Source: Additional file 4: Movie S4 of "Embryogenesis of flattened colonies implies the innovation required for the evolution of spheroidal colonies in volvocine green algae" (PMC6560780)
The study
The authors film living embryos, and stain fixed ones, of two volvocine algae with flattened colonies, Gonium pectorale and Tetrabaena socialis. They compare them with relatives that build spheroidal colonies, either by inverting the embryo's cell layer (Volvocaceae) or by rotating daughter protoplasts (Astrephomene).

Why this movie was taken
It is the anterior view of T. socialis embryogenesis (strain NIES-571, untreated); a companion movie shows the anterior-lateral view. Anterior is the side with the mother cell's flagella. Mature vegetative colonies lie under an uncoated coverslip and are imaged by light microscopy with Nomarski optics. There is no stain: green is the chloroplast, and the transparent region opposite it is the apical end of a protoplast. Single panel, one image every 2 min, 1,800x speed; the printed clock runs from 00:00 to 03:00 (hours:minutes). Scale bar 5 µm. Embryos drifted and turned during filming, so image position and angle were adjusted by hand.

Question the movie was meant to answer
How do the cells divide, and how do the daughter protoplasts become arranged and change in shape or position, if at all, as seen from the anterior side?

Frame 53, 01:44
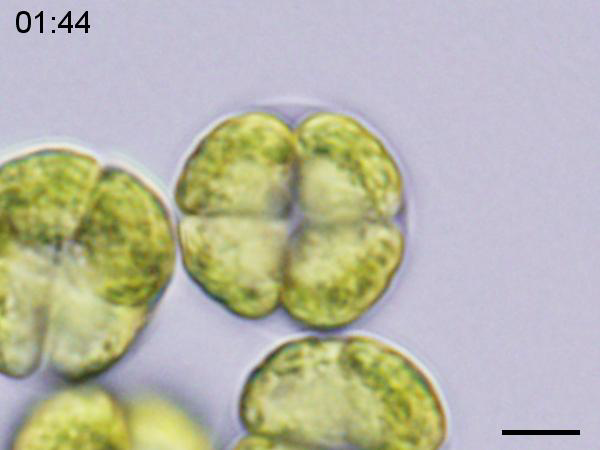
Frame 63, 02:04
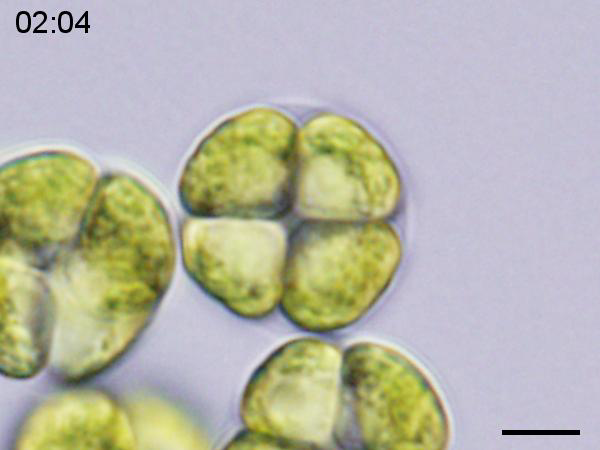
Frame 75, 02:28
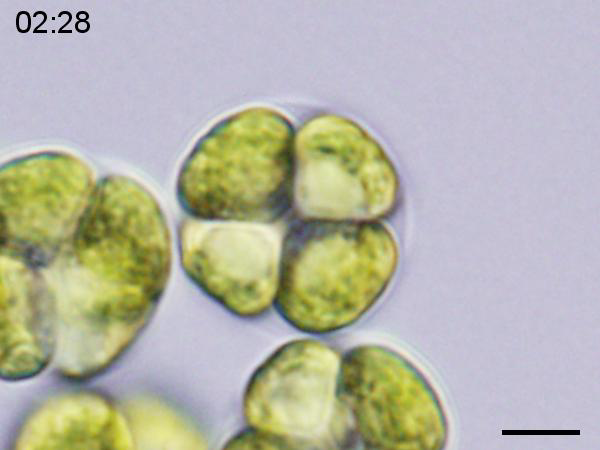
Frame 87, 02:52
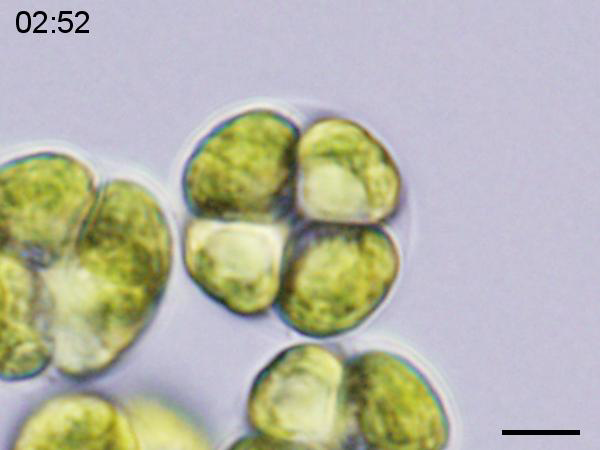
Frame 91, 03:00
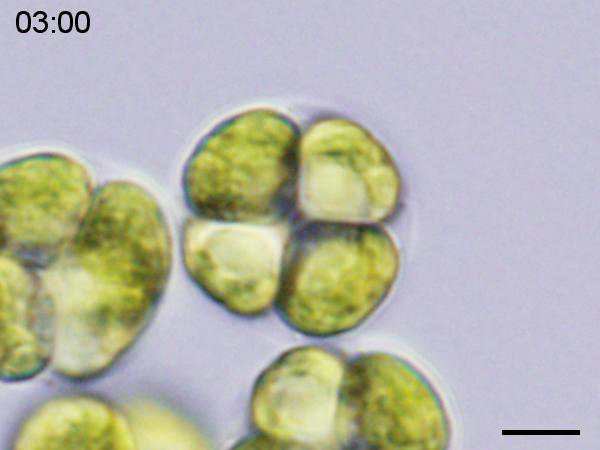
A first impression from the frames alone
Diagonal daughters move apart in depth after the second cleavage. Seen: the four quarters look much alike at 01:44. One diagonal pair then loses its clear zone and turns greener, while the other becomes paler with clean bright edges. The change levels off by about 02:40. Focus drift should change all four in the same direction, and a whole-embryo tilt should set one side against the other. Inference: alternate daughters slide along the anterior-posterior axis, a small post-cleavage rearrangement in a species expected to show neither inversion nor rotation. The companion movie shows a slip of nearly 1 µm. The cause is unknown; rounding against bridged neighbours or slightly tilted furrows are both possible.

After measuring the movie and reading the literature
Opposite daughter cells slide after dividing, as reported
In the two filmed embryos of this four-celled alga that could be measured, one diagonal pair of daughter cells shifts towards the front relative to the other pair after the last division, by about a micrometre in the one seen at an angle; the source paper already describes and draws this "slight shifting".

Tetrabaena socialis builds a four-celled colony with two perpendicular cleavages. The first reader noticed that, after the second one, the four daughters stop looking alike: one diagonal pair loses its clear zone and darkens while the other becomes paler. One test the idea really needs, a z-stack of the four apices, cannot be run on this movie, so within it depth is inferred from appearance.

The appearance is real. All 4 of 4 daughters of the embryo change in the stated direction, in every one of 200 random placements of the measuring regions. The diagonal contrast rises from -0.9±0.8 before cleavage to 46.9±1.3, while the average of all four moves by about 2 units, with steady background. It is not perfectly tidy. A top-bottom difference of about -16 also grows, the members of each pair change unequally, and one cell brightens slightly before it darkens. A colour index in small central boxes did not separate the pairs. Some turning probably contributes, but focus drift or tilt alone would not make a diagonal.

The companion movie gives one more embryo, seen at an angle. There, between frames 30-50 and 72-86, the base of the right front cell rises by 1.04-1.30 µm relative to the left one, while at the top it is the left side that rises, by 0.82-2.16 µm (12 of 12 settings). Turning in the image plane would lift the same side at top and bottom. The base offset falls again later, and its baseline drifts a little, so the size is approximate. The first reader's "nearly 1 µm" is fair.

Sliding of one diagonal pair towards the front explains both views, in 2 of 2 embryos measured. The darkened cells are the ones the authors labelled A and A' when tracing this very movie, and these are the cells they say shift anteriorly. Chloroplast movement inside still cells could mimic the first movie, but not the second or the shifted basal bodies in fixed embryos.

The finding is therefore not new. The source paper states it in the abstract and Results, titles Fig. 3 with it, supports it in Fig. 5d, and draws it in Figs. 6 and S5b. It reports at least three almost identical observations. The nearest other paper that I opened, on the same strain, says the protoplasts did not move significantly. What remains is a rough time course and size. Gonium could not serve as a negative control. The cause is untested.

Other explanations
1. Focus drift alone (about 1%): predicts all four cells change alike; common mode moved 2 units against 48 for the diagonal.
2. Turning or tilt of the whole embryo alone (about 2%): S4 has a real top-bottom term of about -16, and S5 turns late, so some turning probably contributes. It cannot give a diagonal in S4 or opposite-side rises at base and top in S5.
3. Chloroplast movement inside stationary cells (about 2%): could give the S4 brightness by itself and is not excluded within S4. It does not explain the S5 contours or the fixed basal bodies.
4. Mechanism, all untested: passive rounding of bridged cells in the mother wall, tilted furrows, or active movement at bridges. The authors say only that putative InvA homologues "might be involved". Cells round from quarter-ellipsoid to ovoid in the same period, which fits packing but proves nothing.

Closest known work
PMC6560780 (source; opened): same event, strain, cell pair and direction, and the S4 embryo labelled. Left over: only a rough time course and axial size.
PMC3859500 (Arakaki et al. 2013; passages opened): same strain NIES-571, time-lapse and TEM; bridges persist after new flagella form; states that the four protoplasts keep the clover form "without significant movement from one another". Differs: does not report the shift.
PMC5103382 (Astrephomene, protoplast rotation) and PMC5062935 (Pleodorina, inversion): title and opening only, not opened; different movements.

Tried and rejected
G-B colour in small central boxes: does not separate the pairs; counted against the "greener" wording. Reading from enlarged pixels which pair touches at the centre: too blurred to decide; the authors' tracing was used. Exponential fit of the diagonal contrast: time constant 20 frames, half the fit window, not relied on. First S5 estimate from one column pair, maximum 1.21 µm: replaced by 12 settings, since a single setting could not exclude in-plane turning. Gonium as negative control: four-celled stage too short and the focus/view changes. Left neighbour in the main movie: lateral and cropped, not measured.

